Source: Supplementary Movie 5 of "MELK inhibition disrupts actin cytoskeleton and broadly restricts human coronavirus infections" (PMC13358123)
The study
The authors look for human protein kinases that matter for infection by several human coronaviruses, and test how a drug against one of them, the MELK inhibitor OTSSP167, affects the actin cytoskeleton of cultured human liver-derived Huh7 cells.

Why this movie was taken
It is part of the untreated baseline for the live actin imaging. It is a magnified view (inset 2) of a Huh7 cell given only DMSO, the drug's solvent; no OTSSP167, and no virus is mentioned for this imaging. Red is SiR-actin, a fluorogenic live-cell probe for filamentous actin (F-actin), loaded at 100 nM for 4 h before treatment. Single panel, laser scanning confocal, 63× oil objective. The methods give one image every 2 min for 3 h, while the results text speaks of a 4 h observation period; no clock or scale bar is visible in the first and last frames, and the time span of this clip is not certain. The scale of the magnified view is not given.

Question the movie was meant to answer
How does F-actin in this region of a control cell behave over time, in arrangement, length and brightness?

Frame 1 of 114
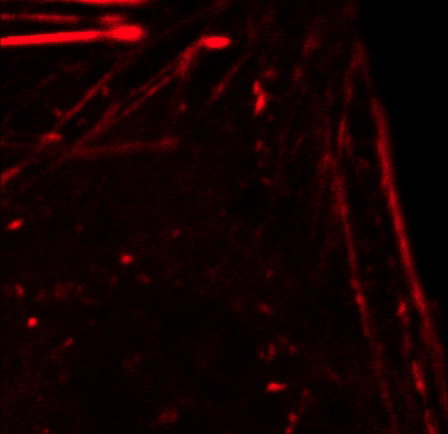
This Huh7 cell is spread between a neighbour and a cell-free space, holding its actin in thin bundles and many small patches. SiR-actin reports F-actin, so brightness roughly follows how densely filaments are packed. A bundle lines the smooth cell edge facing cell-free space, with thinner strands running alongside it, as expected of a border pulled taut between anchorage points. Faint oblique fibres run toward the cell's outer corner, where a bright elongated body sits at their tip, and one blurred straight fibre lies across their inner part. The thick fibres with bright, swollen ends belong to an adjacent Huh7 cell: the wider view of the same field shows them ending at that cell's corner, across a gap. Such ends are probably focal adhesions, though no adhesion marker confirms it. The cell also carries scattered F-actin puncta, which could be endocytic patches, actin on vesicles, small adhesions or surface protrusions seen end-on.

In animal cells generally, stress fibres are actin filaments crosslinked by α-actinin and pulled by myosin II, and they persist while their subunits turn over; small patches often assemble and vanish within minutes. The DMSO control asks how much fibres and puncta rearrange, lengthen or change brightness without MELK inhibition, the reference for judging OTSSP167. Because the probe derives from jasplakinolide, it may itself slow filament turnover. One frame shows organisation, not dynamics.

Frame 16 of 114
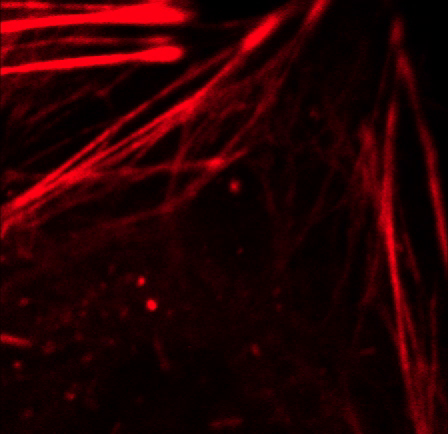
The cell is building up its stress fibres while its small actin bodies are remodelled or lost. Over about 24 min the thin oblique fibres brighten and thicken into a bundle converging on one inner point, with finer side strands joining it. The strand just inside the free edge also strengthens, and a faint mesh appears between the two systems. This probably reflects new assembly together with myosin-driven alignment and bundling. F-actin signal in this cell rises by roughly 60%, whereas three other cells in the wider field gain at most about 15%, so probe uptake common to all cells cannot explain it. A focal shift could still contribute, because the blurred horizontal fibre becomes sharp by frame 10 as patches fade.

The neighbouring cell's fibres, the horizontal strand and the free edge shift together, and unrelated cells in the wider field shift the same way, so this is stage drift and not spreading. One elongated patch does travel inward relative to the fibres, at first about 0.4 µm/min and later nearer 0.1 µm/min, rounding up as it slows; this is consistent with retrograde flow or vesicle-associated actin.

The bright body at the oblique fibres' tip turns, breaks up and is gone by frame 10, so it was probably a mobile actin body rather than an adhesion.

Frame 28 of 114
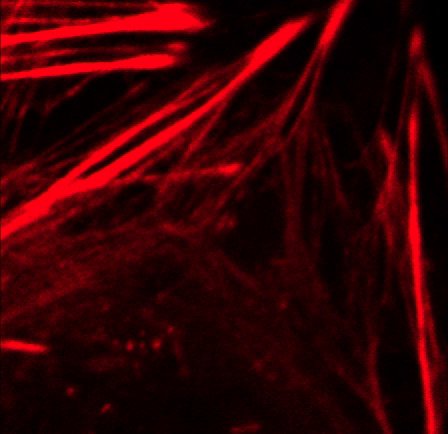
The cell is consolidating its oblique stress fibres: by frame 28, about 20 min after frame 16, several fine strands have merged into two dense cables, and the thicker one has filled in steadily. This gradual side-by-side coalescence fits zippering by crosslinkers and myosin II, though added filaments would look similar; in U2OS cells, precursor bundles fuse in this way into thicker contractile ones (PMC4714978). The next bundle toward the free edge also thickens, and a fan of thin fibres now spreads inward from it, linking it to the dim mesh. The strand just inside the edge becomes a thick cable, while the edge bundle itself drifts largely out of view.

Not every bundle gains. In the adjacent cell, one thick fibre's blunt end recedes by about 0.7 µm between frames 22 and 28, although residual stage drift carries the fibre above it the other way; its anchorage may have slid or its tip disassembled. The lone horizontal fibre keeps its bright end throughout, making an adhesion there more plausible.

The brightest interior puncta move and fade, leaving smaller ones by frame 28; turnover or departure from the focal plane could explain this.

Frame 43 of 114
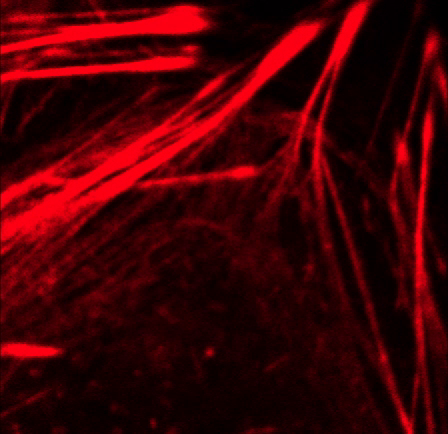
The cell is knitting its actin into a longer tensile network linking the oblique bundles to the region behind its free edge. The forked bundle's arms brighten, and its diffuse fan resolves into one long, straight fibre. By frame 37 this runs to the lower strand, previously curved, which has straightened. Slack being taken up is what myosin II contraction would produce, with crosslinking or assembly probably adding filaments.

Meanwhile the thick cable just inside the free edge thins, forks at its lower end and swings inward there. It is an internal fibre rather than the margin, because the edge bundle still lies outside it. Load may be passing to the new fibre, though force is not measured.

The oblique bundle broadens, but its upper cable frays into strands from about frame 34, so its coalescence is not one-way. A faint arc spanning the oblique and forked bundles from frame 37 could be a concave lamellar edge, an internal contractile arc or actin entering focus. The horizontal fibre's shaft thickens behind its persistent bright tip, favouring an anchored, growing fibre. Interior puncta remain transient.

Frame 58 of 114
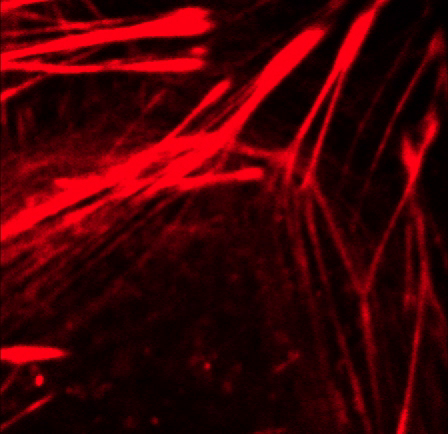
The cell is condensing a transverse arc and drawing it inward between two firm bundles. The faint arc linking the oblique and forked bundles sharpens into a cable and advances roughly 3 µm between frames 43 and 58 (about 24 min), bowing inward toward the dark oval that is probably the nucleus, while the bundles' outer ends stay nearly fixed. Faint actin, well above the level of cell-free background at frame 1, remains outside the arc and brightens slightly, so the arc is probably internal rather than a withdrawing margin. In migrating cells such arcs carry myosin II and flow toward the cell centre (PMC4714978), but no myosin is labelled here.

The cable behind the free edge reorganises abruptly. It bows by frame 49, and by frame 55 a segment is kinked and tied to the forked bundle. The resulting Y-shaped junction moves further inward by frame 58, suggesting myosin-generated tension beating a weakened anchorage. The neighbouring actin body joins the cable's upper end.

The long fibre that linked the forked bundle to the lower strand also shifts inward at its lower end, so that link was not stable. Meanwhile the oblique bundle compacts where the arc pulls on it, and the horizontal fibre thickens and joins it, its bright tip almost stationary, as an adhesion would be.

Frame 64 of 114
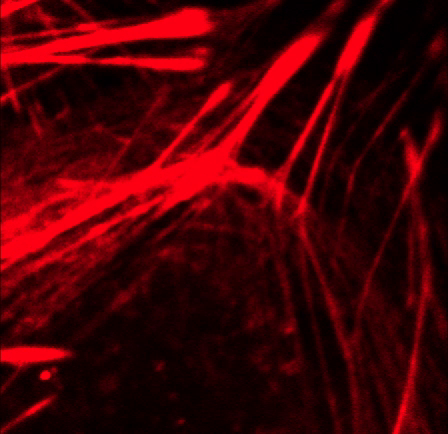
The cell continues to draw its transverse arc inward, about 1.7 µm in roughly 10 min, and the arc now lies over the outer part of the horizontal fibre. By frame 61 the arc has advanced and the fibre's end looks thinner and less distinct. By frame 64 the two appear as one thick cable running from the oblique bundle to the forked one. At this resolution overlap at different heights looks the same as fusion, so the fibre's tip may simply be hidden.

The oblique bundle fills its internal gaps where the arc joins, and the forked bundle's arms lengthen inward while their outer ends hold. This is probably actomyosin pulling between firm anchorages, with crosslinking packing the filaments.

The Y-shaped junction also slides further inward as its outer arm thins, consistent with stretching or filament loss. Faint fibres and short transverse strands outside the arc now bend or become visible, which supports an internal arc rather than the true cell margin.

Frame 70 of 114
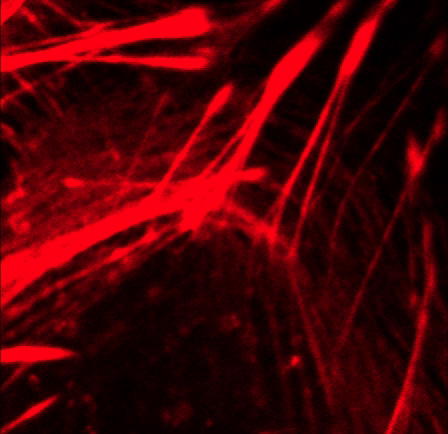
The cell keeps pulling its transverse arc inward, and the arc slides past the horizontal fibre rather than staying fused to it. By frame 67 the fibre's blunt outer tip is distinct again, in almost the same place, and by frame 70 the arc lies nearly 3 µm further in than at frame 64, dimmer and splayed into strands. The tip was therefore masked rather than lost, and the fibre did not hold the arc back: it moves at about 0.3 µm/min here, no slower than before. A bright inner tip is now clear too, so this is probably a stress fibre anchored at both ends, crossed by the oblique bundle.

The oblique bundle bends inward and the forked arms lengthen while their outer ends hold, as sustained myosin pull would produce. The arc's fading suggests filament loss or dispersal. Transverse strands outside it favour an internal arc over the cell margin.

Behind the free edge, the Y-shaped junction has come apart by frame 67 and a gap opens in the cable beside the knot, consistent with severing or local depolymerisation, though fibres leaving focus could look similar.

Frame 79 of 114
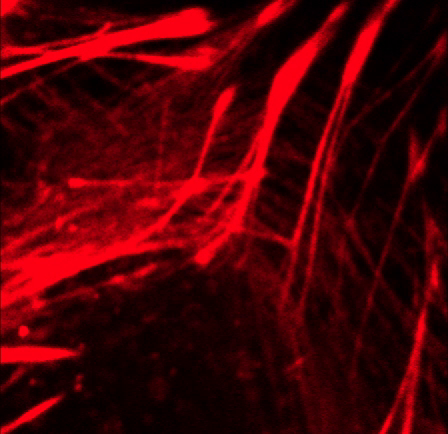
The cell is now loosening the dense node where its oblique bundle, arc and horizontal fibre met, as the actin there keeps moving inward. From frame 73 the node opens into separate strands, and the trunk below it frays and dims. The bundle's inner end slides inward as a blunt tip, while the forked arms lengthen and straighten. Their outer ends still hold, so myosin pull probably continues as crosslinks give way or filaments are lost.

The horizontal fibre keeps both tips almost still, strengthening the case that it is anchored at both ends. By frame 79 a short club-ended fibre bends sharply where it crosses it, with dense actin at the crossing; the two may be mechanically coupled, or may only overlap.

The old arc disperses, while fine transverse strands form a ladder outside it, one sharpening by frame 79; this favours successive internal arcs. At the cell's outer corner, beside the adjacent cell's fibre tips, a new fibre begins to brighten, roughly doubling local signal between frames 70 and 79, so assembly accompanies the loss. Behind the free edge, the torn cable thins further and its lower part begins to split.

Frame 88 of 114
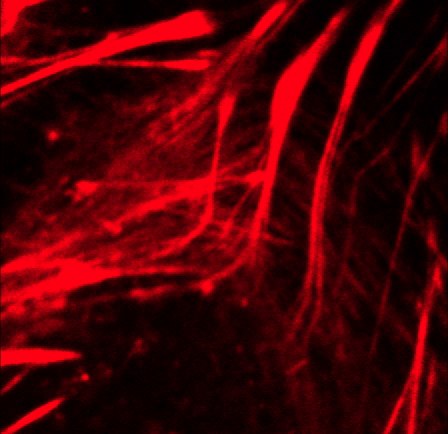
The cell is releasing some cross-links in its actin network while assembling a new bundle at its outer corner. Beside the club-ended fibre, a fibre entering from the corner brightens strongly up to frame 85 and, by frame 88, fans inward as a brush of fine filaments, which fits new assembly or recruitment of filaments at a corner anchorage.

The transverse strand between the oblique and forked bundles is still continuous, though faint, at frame 82, and by frame 85 only a stub remains, consistent with severing or unbinding. The forked arms swing toward the free edge by about 0.7 µm and close together over the same step, but they were already moving that way at a similar speed, so release of the strand need not be the cause; the ongoing swing may instead have broken it.

The bend in the club-ended fibre slides inward past the horizontal fibre, so any coupling there was at most transient. Behind it, a curved band condenses from the crossing by frame 88, probably by bundling of nearby filaments. The horizontal fibre's tip at the oblique bundle holds, but its far tip becomes ragged, weakening the case for two stable anchors.

The oblique bundle's blunt end keeps moving inward on a thinning tether. Toward the free edge, a thin fibre kinks sharply, so the network there is also being displaced.

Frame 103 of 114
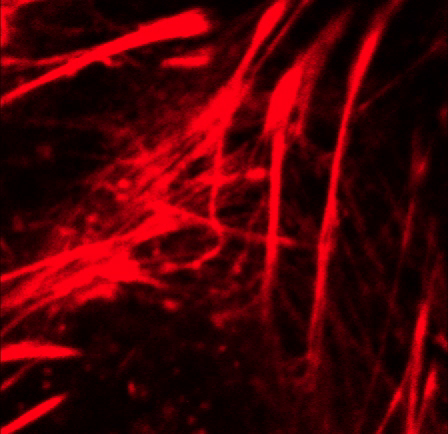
The cell is dismantling several fibres while condensing others, and anchored ends seem to outlast the fibres between them. Through frame 91 the curved band joins the horizontal fibre's tip; it then disperses, and by frame 103 the tip sits alone, almost unmoved. The adjacent cell shows the same pattern: its thinner blunt-ended fibre loses its middle by frame 100, leaving a bright stationary end beside its thick fibre. Severing or depolymerisation between persisting adhesions fits both.

A straight transverse strand sharpens from frame 91, running from the inner network across the oblique bundle. The club-ended fibre's bend stays close to it while its inner arm curls into a loop by frame 103, suggesting the strand catches a fibre that is losing tension.

The curved link from the oblique bundle to the inner network breaks up, and the bundle straightens and swings toward the free edge, as if released. Its blunt head splits by frame 103. The forked arms meanwhile zip together, and the club end merges with the thickening corner bundle beside it, so bundling continues alongside loss. Focus change alone would not explain these opposing outcomes.

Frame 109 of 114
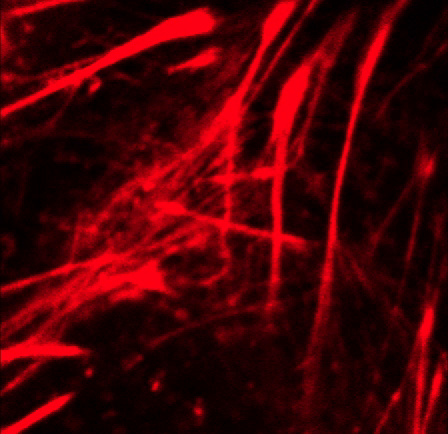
The cell is now turning its transverse strand into a distinct, stress-fibre-like cable while the dense inner network it sprang from comes apart. At frame 103 the strand is rooted in that network's thick trunk. By frame 106 a gap separates them, and by frame 109 the strand is straighter and brighter, with a blunt inner end of its own, while the trunk frays into fine filaments. Bundling of released filaments under tension could do this, and the blunt end may be a new anchor, though no adhesion marker confirms it.

The club-ended fibre's loop fades and opens into a hook, but its bend stays at the strand, supporting a catch there. The horizontal fibre's isolated tip regains a short shaft, so its loss was partial or reversible.

The forked bundle's inner tail dims, while a thin arc appears from the oblique bundle's tail by frame 109; new assembly or entry into focus could explain it. The anchored ends shift together only slightly, as drift would do.

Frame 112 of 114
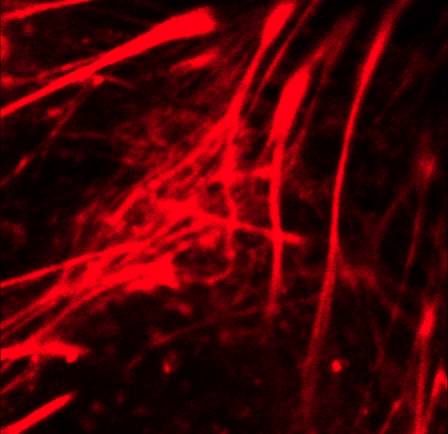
The cell is re-condensing its inner actin network, which had been fraying. By frame 112 the diffuse filaments below the club-ended fibre's branch point have gathered into distinct cables around open meshes, and one sharpens into a long fibre ending bluntly deeper inside. The transverse strand's inner end broadens and rejoins the fibres beside it, so its separation was temporary and the blunt end need not be a new anchor. Crosslinking and myosin-driven bundling would produce such coarsening. Focus could add to it, as the network brightens together, yet the stationary outer fibre ends look almost unchanged. All of this is a single step between two images, so its pace is unresolved.

The network's thick lower head also enlarges and advances outward, which fits a pull or added filaments. The club-ended fibre thickens where it meets the horizontal fibre's short shaft and still bends at the transverse strand, so both links may bear load, although tension is not reported. The thin arc off the oblique bundle's tail persists: it dims a little toward the bundle but stays traceable, and its inner part is slightly brighter.

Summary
The Huh7 cell organises F-actin as probable contractile bundles whose ends often stay put while the actin between them is pulled, merged and taken apart. Each distinct image is shown three times, so the clip holds 38 images; matched to the clocked wide view, they lie 4–6 min apart and span just under 3 h. The field is about 30 µm wide and includes the tips of an adjacent cell's thick fibres.

At frame 1 the cell had a taut edge bundle, faint fibres and many mobile puncta. By frame 43 (about 68 min) it had brightened and merged thin oblique fibres into thick bundles; the shared outward shift meanwhile was stage drift. Between frames 43 and 73 (68–116 min) a transverse arc condensed, moved about 8 µm inward past the horizontal fibre and splayed, while an internal cable behind the free edge kinked and came apart. From frames 73 to 103 (116–164 min) the dense node opened, links were lost, the forked arms zipped together and a new bundle grew at the cell's outer corner. By frame 112 (about 178 min) the inner network had condensed again around open meshes, crossed by a new transverse cable. Myosin II pull, crosslinking and turnover would explain this, but only F-actin was labelled.

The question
The movie answers partly. Arrangement is the clearest: without MELK inhibition, this region keeps prominent stress fibres yet continually rearranges them (frames 1, 43, 70, 88, 112). Length has no single trend: the forked arms lengthen inward (58–79), while other fibres fragment or lose their shafts (88–103). Brightness rises almost threefold in this cell by frame 43, then stays roughly level, with no general F-actin loss by frame 112. Other cells in the same field gained about a third or less over that time, so the rise is not uniform probe uptake, though focus and local uptake remain possible. It is not a general property of DMSO cells either: the other control inset lost about a third of its mean signal, partly perhaps because drift moved structures out of it. Thick bundles are saturated, so their brightness cannot be compared. This is one region and cannot by itself show what OTSSP167 does.

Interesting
First, fibre ends outlast shafts, in both cells. The horizontal fibre leaves an isolated tip that regains a short shaft (103–109). In the adjacent cell a thick fibre pivots around an almost fixed end (43–112) and its thinner neighbour leaves only a tip (100–112). Persistent adhesions could set where fibres regrow. I am fairly confident of the pattern, less so of the cause. Image paxillin or zyxin alongside actin, with z-stacks.

Second, a transverse arc slides inward at roughly 0.2 µm/min past an anchored fibre and disperses, while other transverse strands form outside it (58–79). Faint actin outside it argues for an internal arc. In U2OS cells arcs flow toward the cell centre and fuse into contractile fibres (PMC4714978); here this arc instead came apart. Confidence is moderate. Track myosin light chain and actin speckles in 3D, with and without blebbistatin.

Third, fibres may be mechanically linked. The club-ended fibre stays bent at a transverse cable (103–112). The forked arms swing as a strand vanishes (82–85), but they were already swinging, so that is weak evidence. Confidence is low. Cut single strands by laser and measure recoil, with α-actinin labelled. Because SiR-actin is a jasplakinolide derivative and such probes can affect actin dynamics (PMC12684325), another reporter should be tried.

